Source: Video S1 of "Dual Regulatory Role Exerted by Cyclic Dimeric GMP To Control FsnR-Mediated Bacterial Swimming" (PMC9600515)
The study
The authors work with the opportunistic pathogen Stenotrophomonas maltophilia, mutating genes for predicted enzymes that make or break down the second messenger c-di-GMP and testing what this does to motility. One of these proteins, SisP, has predicted sensor domains plus a GGDEF and an EAL domain.

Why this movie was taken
To look at individual live cells under the light microscope (Olympus BX51), alongside plate assays. Samples for videos were picked from the margin of the zone of growth on semisoft (0.15%) agar motility plates incubated at 28°C. Four panels: A, wild type with empty plasmid (WT-EV); B, sisP deletion with empty plasmid; C, sisP deletion with a plasmid constitutively expressing full-length sisP; D, sisP deletion with a plasmid constitutively expressing sisP lacking the EAL domain. No fluorescent marker is described. Green and blue arrows point to individual cells; the meaning of the two colours is not stated. No clock or scale bar is visible; frame interval and scale are not given, and it is not stated whether magnification is equal between panels.

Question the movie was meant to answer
How do individual cells of each strain behave over time, and does this differ between the four strains?

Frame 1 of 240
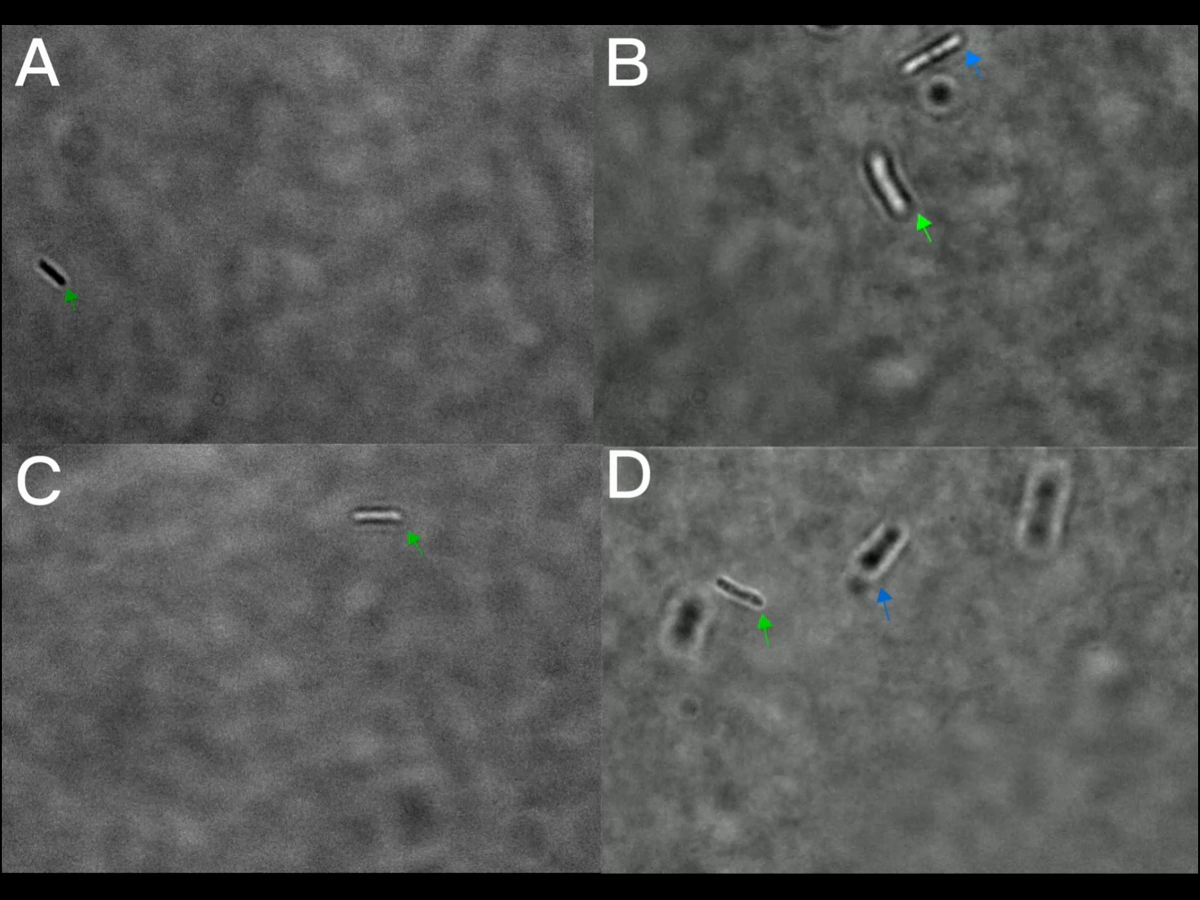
Each rod here is a single *Stenotrophomonas maltophilia* cell, a bacterium known to swim by rotating polar flagella too thin to resolve in this unlabelled view. A proton-driven motor turns each flagellum, and thrust carries the cell through liquid, including the fluid-filled pores of 0.15% agar. In many bacteria, high cyclic di-GMP slows or stops this swimming and favours a sessile, adhesive life. GGDEF domains typically make the messenger and EAL domains break it down; SisP carries both, plus predicted sensor domains, so its net activity cannot be read from sequence alone. The strains ask whether cells need SisP to swim (A versus B), whether full-length SisP restores swimming (C), and whether it can do so without its EAL domain (D).

At the start, wild type and the full-length complemented strain each show one isolated, arrowed rod, while the deletion and EAL-less strains show several. In D some rods are sharp and others blurred, so the cells lie at different depths; the dark-or-bright cell interiors probably reflect focus rather than physiology. The round body in B may be a rod seen end-on. All the rods look intact, but a still frame cannot separate swimming cells from drifting or immobile ones, and differing cell numbers may simply reflect sampling.

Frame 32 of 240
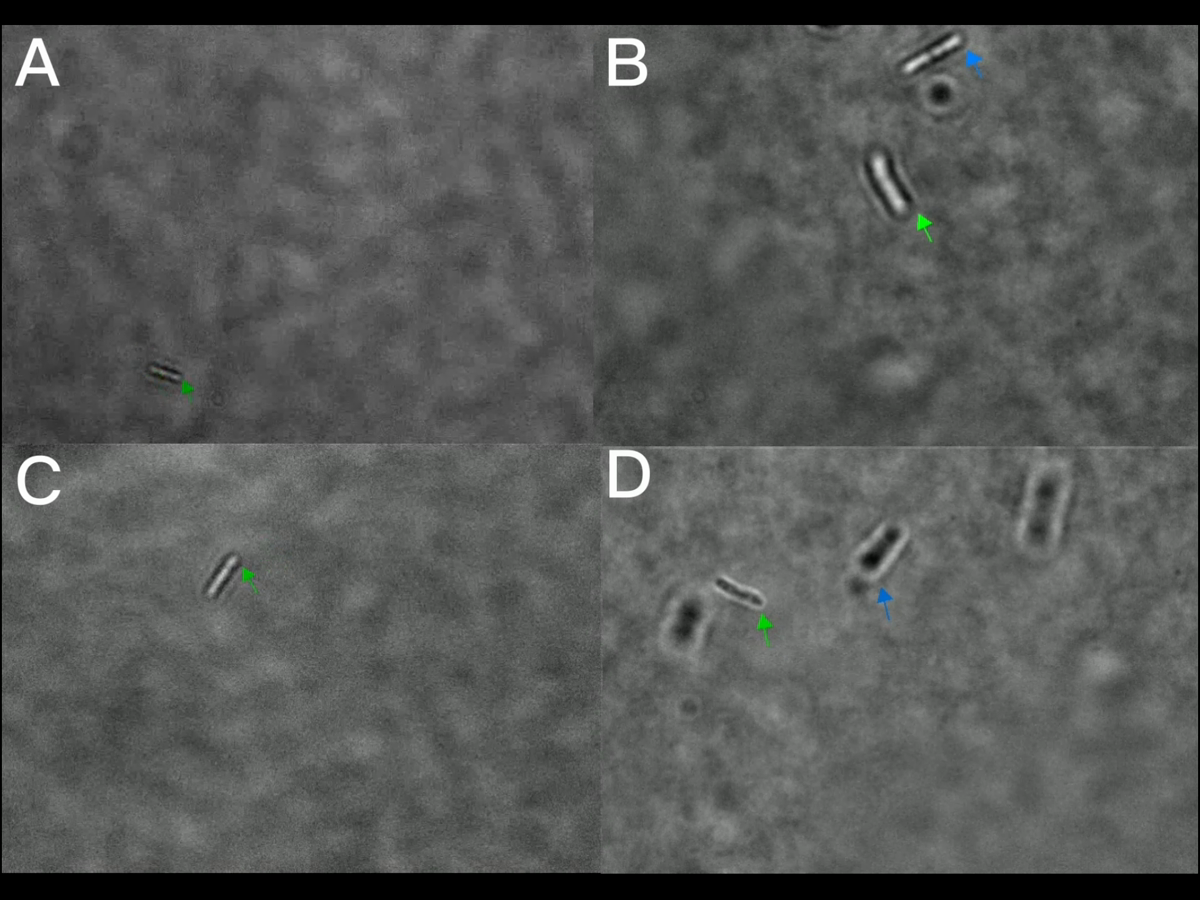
The wild-type and full-length *sisP* cells are swimming, while the deletion and EAL-less cells stay put. The images renew only about every six frames, and over five such steps the wild-type cell travels slightly over four body lengths and the complemented cell about three and a half, each roughly along its long axis. Both rods turn as their paths bend, which fits flagellar thrust better than passive drift, and neither shows a stop or reversal. Gently curved paths are known from bacteria swimming near a surface, where drag on the counter-rotating body and flagellum steers the cell; that may apply here. The wild-type cell's interior changes from dark to pale, probably because it shifts in depth. A blurred round body beside the complemented cell also glides steadily toward the field edge, at about 0.35 cell length per step; it may be a second bacterium swimming at another depth.

No rod in B or D, arrowed or not, changes position or angle. Free cells with idle motors should still jiggle, so these are probably attached or trapped. Full-length SisP therefore appears to restore swimming and the EAL-less form does not, consistent with a need for c-di-GMP breakdown. However, c-di-GMP is not measured, and few cells are shown.

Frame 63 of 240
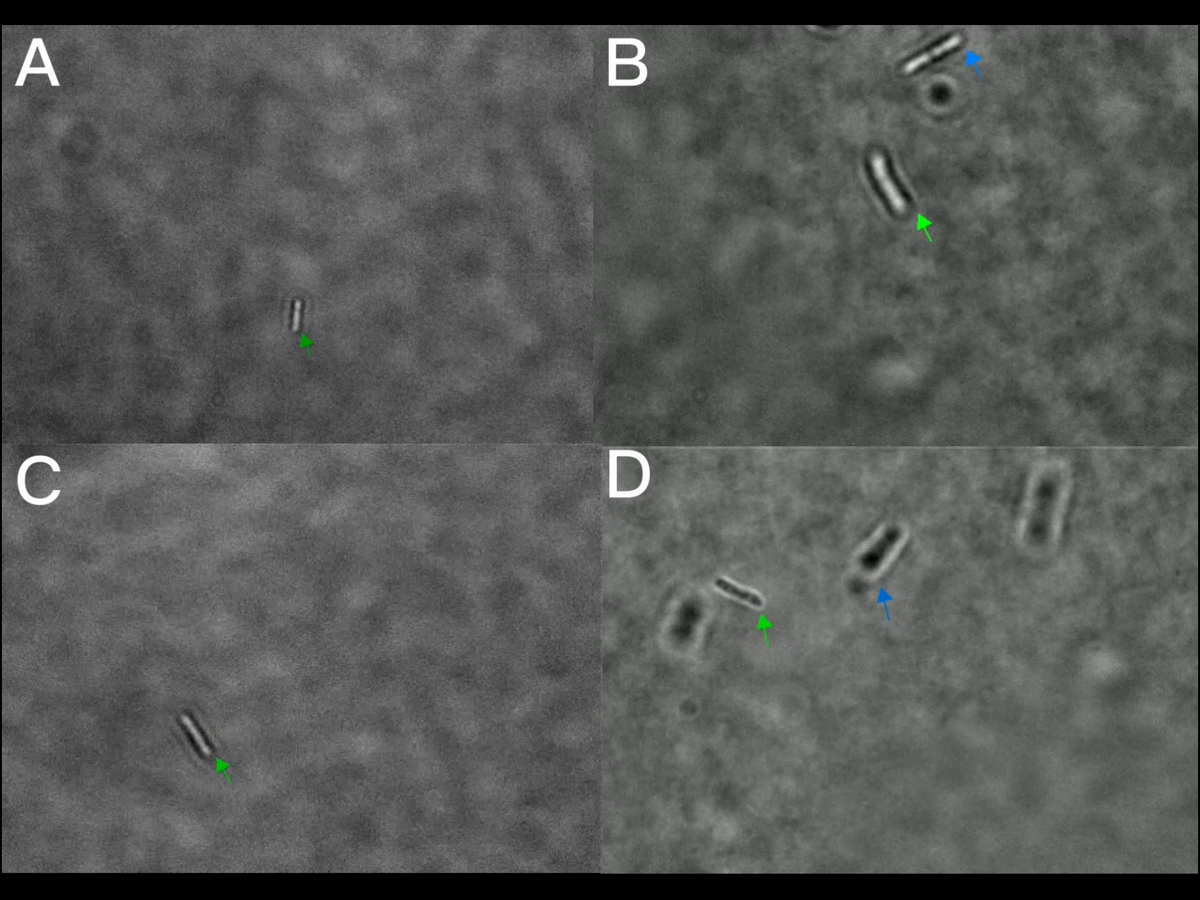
The wild-type and full-length *sisP* cells keep swimming at a fairly steady pace, covering about four to five and three to four body lengths respectively, without a visible reversal. Their shared brief standstill midway is probably a repeated video frame, since two separate cells would hardly pause together.

Each body swings round with its path, the wild-type cell by roughly a right angle and the complemented cell by about two-thirds of that, both in the same rotational sense. Arcs this tight, with the long axis following the heading, strengthen the case for thrust from a rotating flagellum and a nearby surface turning the cell. Random thermal reorientation would not readily give such smooth turns, although two cells cannot establish a shared handedness.

The deletion and EAL-less cells still neither translate nor pivot. A cell held by one pole usually wobbles, so these are probably attached along their length or embedded. The movie therefore shows immobility, but cannot separate stopped motors, missing flagella or stronger adhesion.

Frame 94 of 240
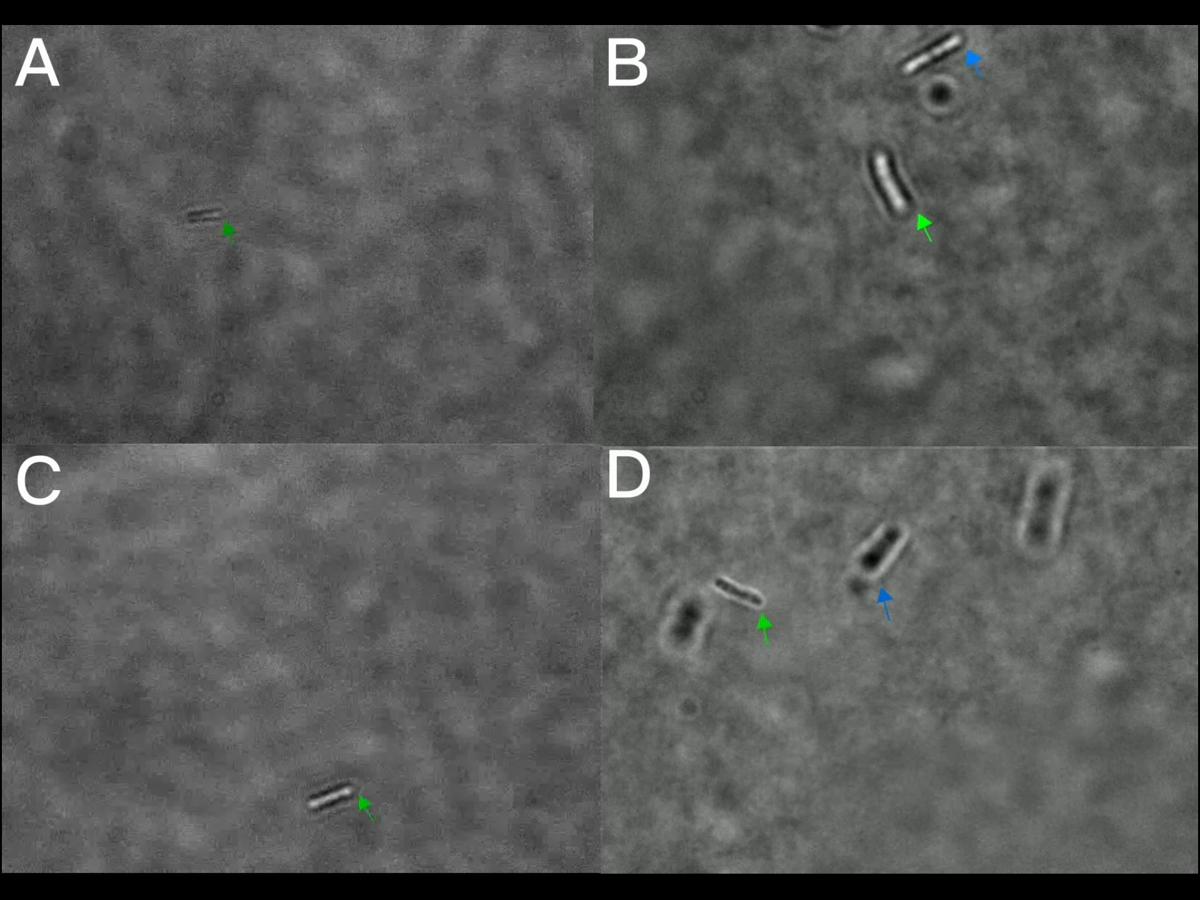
The wild-type and full-length *sisP* cells keep swimming and are now clearly circling. The wild-type cell covers about four to five body lengths while its axis turns by roughly 100 degrees, and the complemented cell slightly over three while turning nearly 80. Both turn counterclockwise as viewed, at a radius of only about two to three body lengths. A turn sustained this long in one direction supports steady thrust near a surface: the flagellum and counter-rotating body are each dragged sideways, in opposite directions, which yaws the cell. The wild-type cell's contrast fades, probably as it tilts or shifts in depth, so it may not stay at a fixed distance from that surface. Neither cell visibly reverses; another shared pause again looks like a repeated video frame.

The deletion and EAL-less cells still do not swim while the swimmers travel many body lengths. The slightly bent, arrowed deletion cell does pivot, though: its axis swings clockwise by about 3 degrees and its centre shifts by a few percent of its length, while its neighbours hold still. That is far less than a free rod would show, but it suggests a cell held loosely rather than set rigidly along its whole length.

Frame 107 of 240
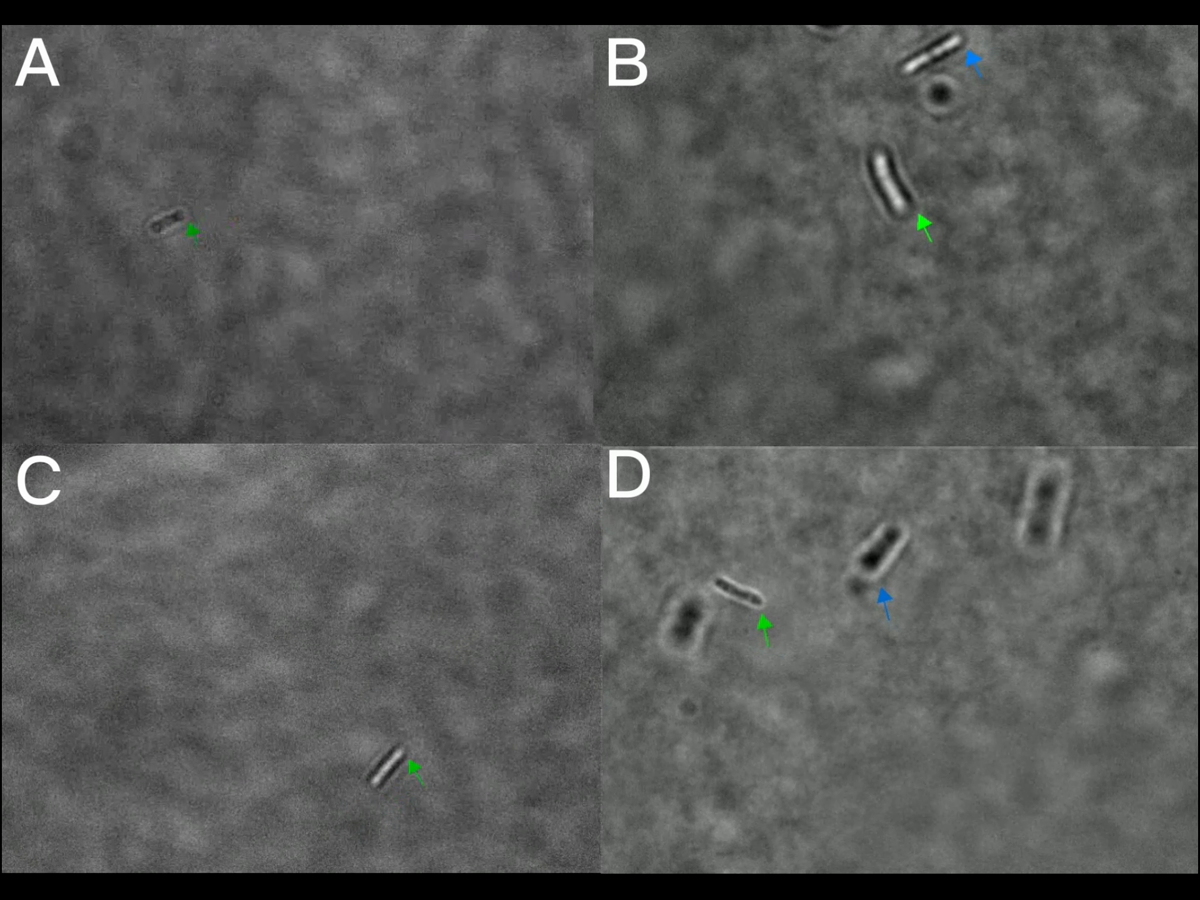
The wild-type cell comes to a halt in the plane of view while the full-length *sisP* cell swims on. The wild-type cell first advances almost one body length along its arc, turning counterclockwise by roughly 20 degrees. In the next step its centre moves less than a tenth of a body length, although the complemented cell covers two-thirds of one in that step. Its axis and contrast still change slightly, so this is not a repeated picture of the same moment. Its motor may have paused, it may be moving mainly in depth, or it may have gone forward and back within the step. Which of these applies depends on where it goes next.

The complemented cell advances nearly one and a half body lengths in two steps, and its axis turns by roughly 30 degrees on the same arc. Its standstills between the steps are repeated video frames, not stop-and-go swimming.

The deletion and EAL-less cells still do not swim, so the contrast between strains is unchanged.

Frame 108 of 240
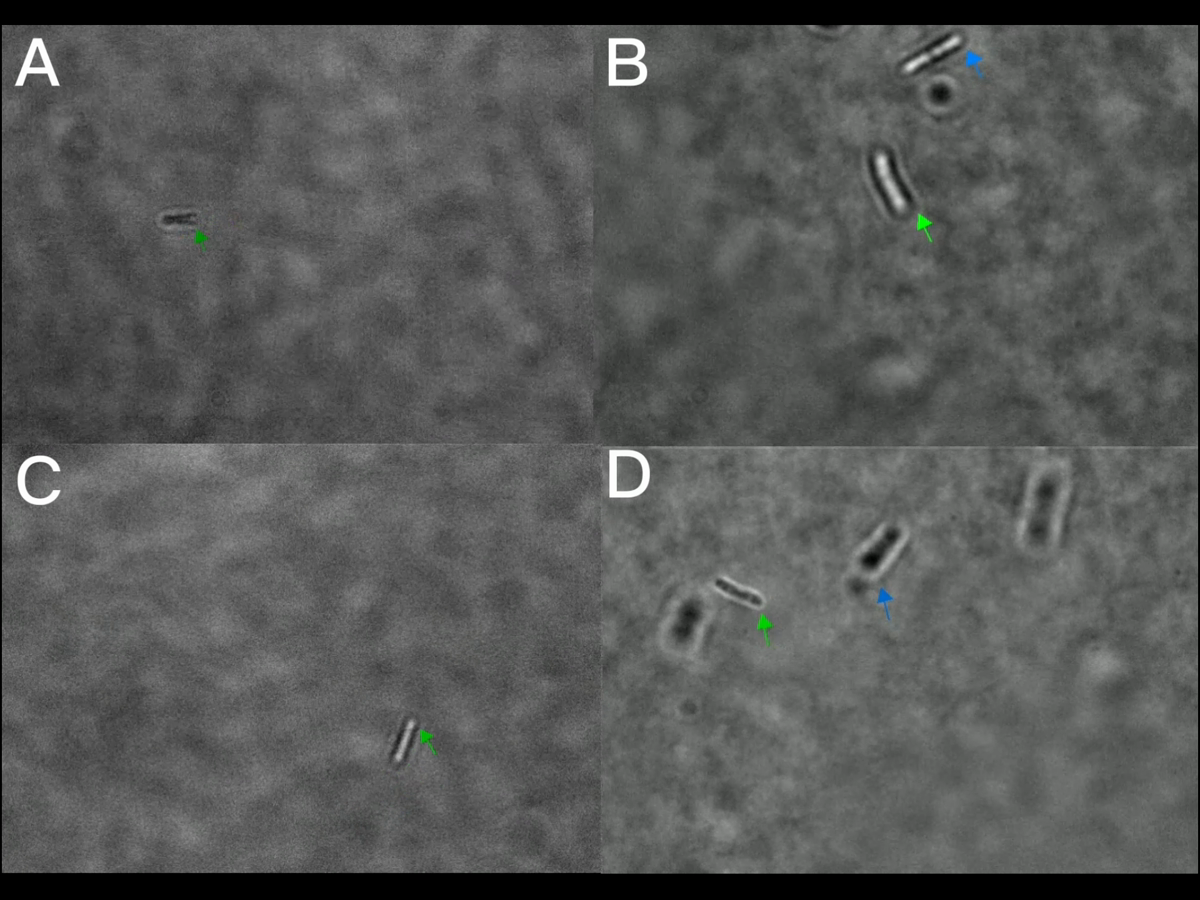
The wild-type cell has probably reversed. After its halt, its centre moves back roughly the way it came, by about a quarter to a third of a body length, so the pole that had been trailing now leads. Its axis also swings clockwise by about 20 degrees, against the counterclockwise turning it has shown so far. In other polar-flagellated bacteria, a switch in flagellar rotation sends the cell backward and flips its turning sense beside a surface (PMC7834020), which would explain the halt, the retreat and the swing together. One short step cannot exclude a thermal kick or a tilt in depth.

The complemented cell keeps swimming counterclockwise, advancing about two-thirds of a body length and turning 15 to 20 degrees, its usual travel per step. Full-length SisP therefore still supports steady thrust.

The deletion and EAL-less cells stay where they are, which adds no new clue to why they do not swim.

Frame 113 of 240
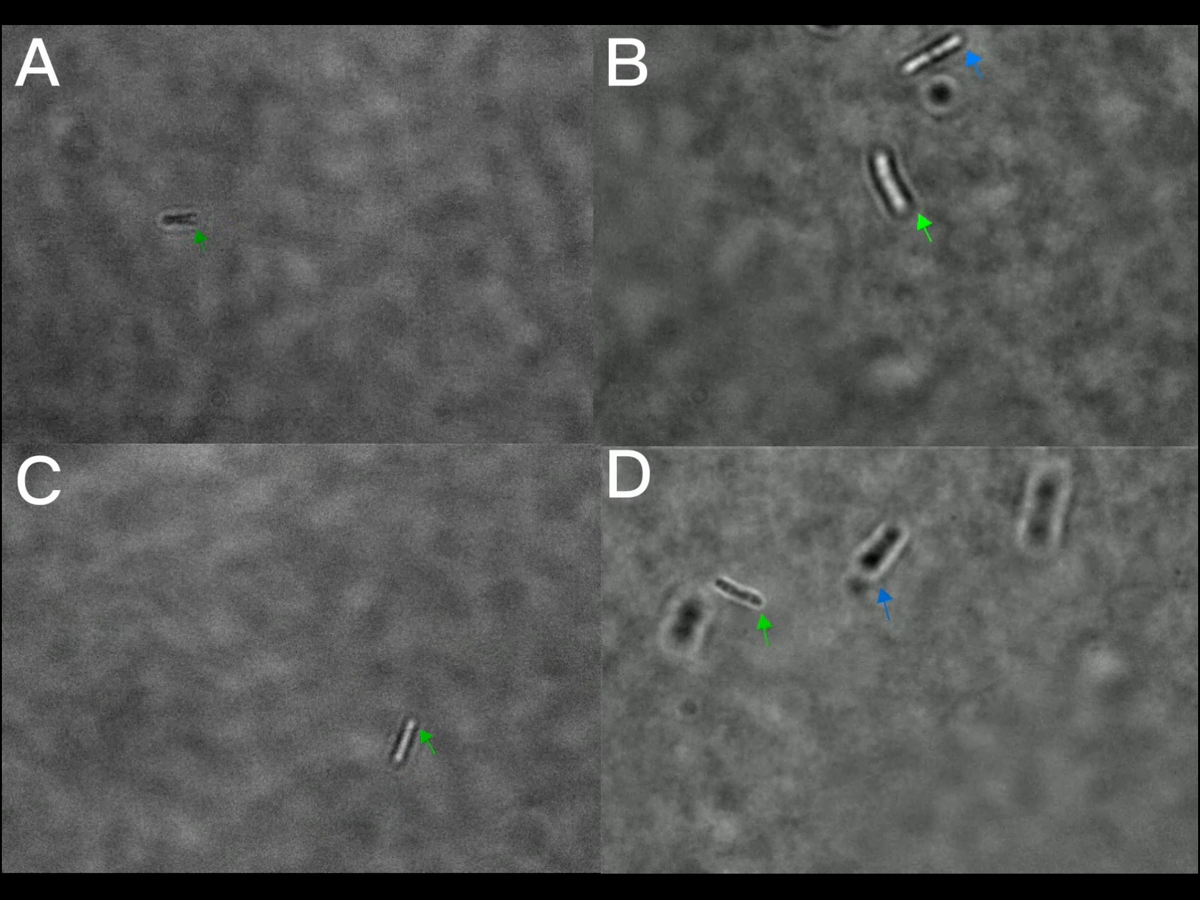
No cell visibly changes over this interval: the wild-type and full-length *sisP* swimmers hold the same position, angle and contrast, and the deletion and EAL-less cells stay as they were. Two separate swimmers are unlikely to stop together, and a free rod with its motor off should still jiggle and drift in focus, so this is a run of repeated video frames, not a biological pause. The immobile strains' stillness here therefore adds no evidence about attachment or motor failure.

The hold does not weaken the case for a reversal of the wild-type cell. Holds of this length separate every pair of steps so far, and the complemented cell has kept nearly the same travel per step across them, so the sampling looks even. The wild-type cell's halt and retreat were its own, but a lasting reversal still has to show in its next path.

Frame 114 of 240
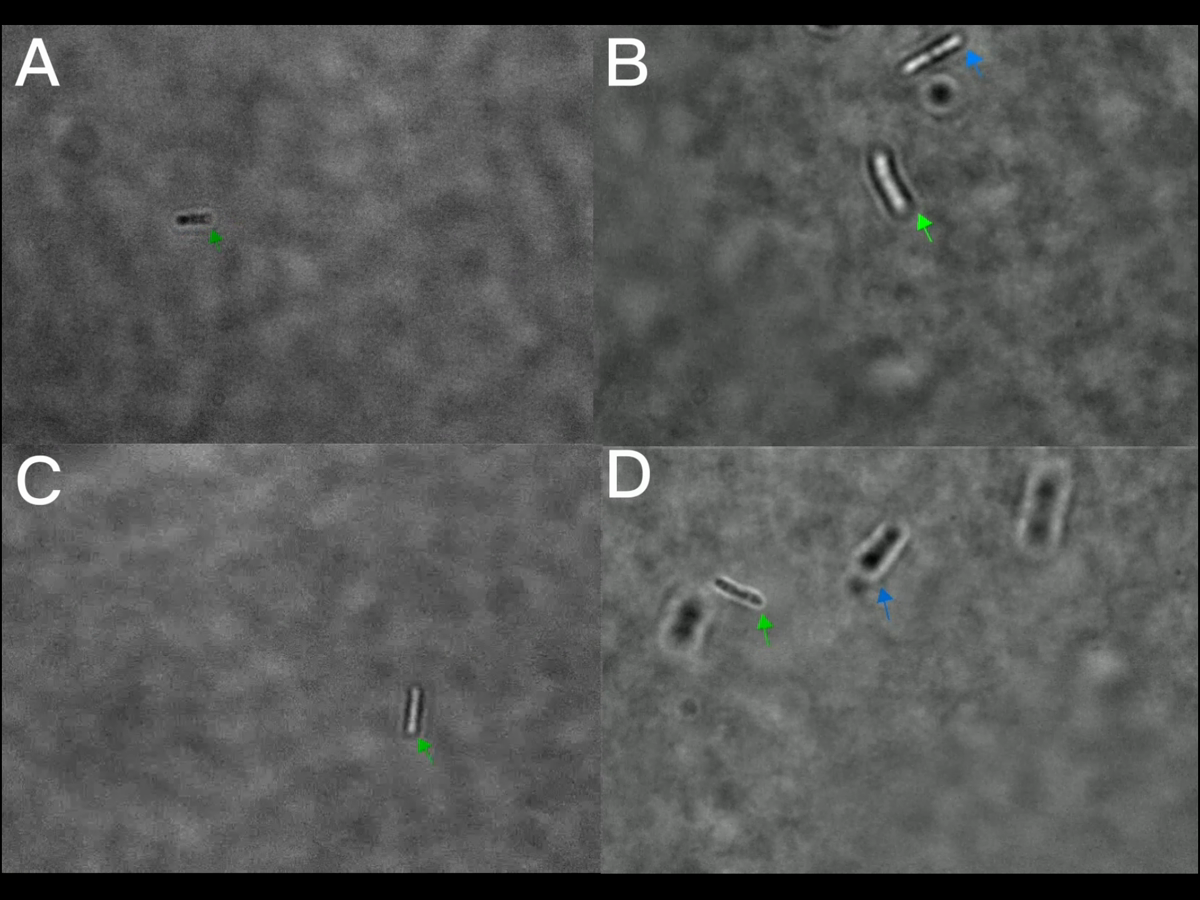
The wild-type cell keeps backing up, which strengthens the case for a reversal. It moves a little under half a body length, nearly along its long axis and again away from its earlier heading, with the same pole leading as in the last step. A thermal kick would not be expected to give two successive steps along the axis in the new direction. Its axis hardly turns, so its new turning sense is not yet clear. Its travel per step is also only about half of what it was on the counterclockwise arc. Its interior looks darker and sharper, probably because its depth changed.

The full-length *sisP* cell advances about two-thirds of a body length in the same step and turns counterclockwise by roughly 15 degrees, so it continues its arc under steady thrust, probably beside a surface.

Because the swimmers show that time has passed here, the deletion and EAL-less cells again count as non-swimming, though the cause remains unresolved.

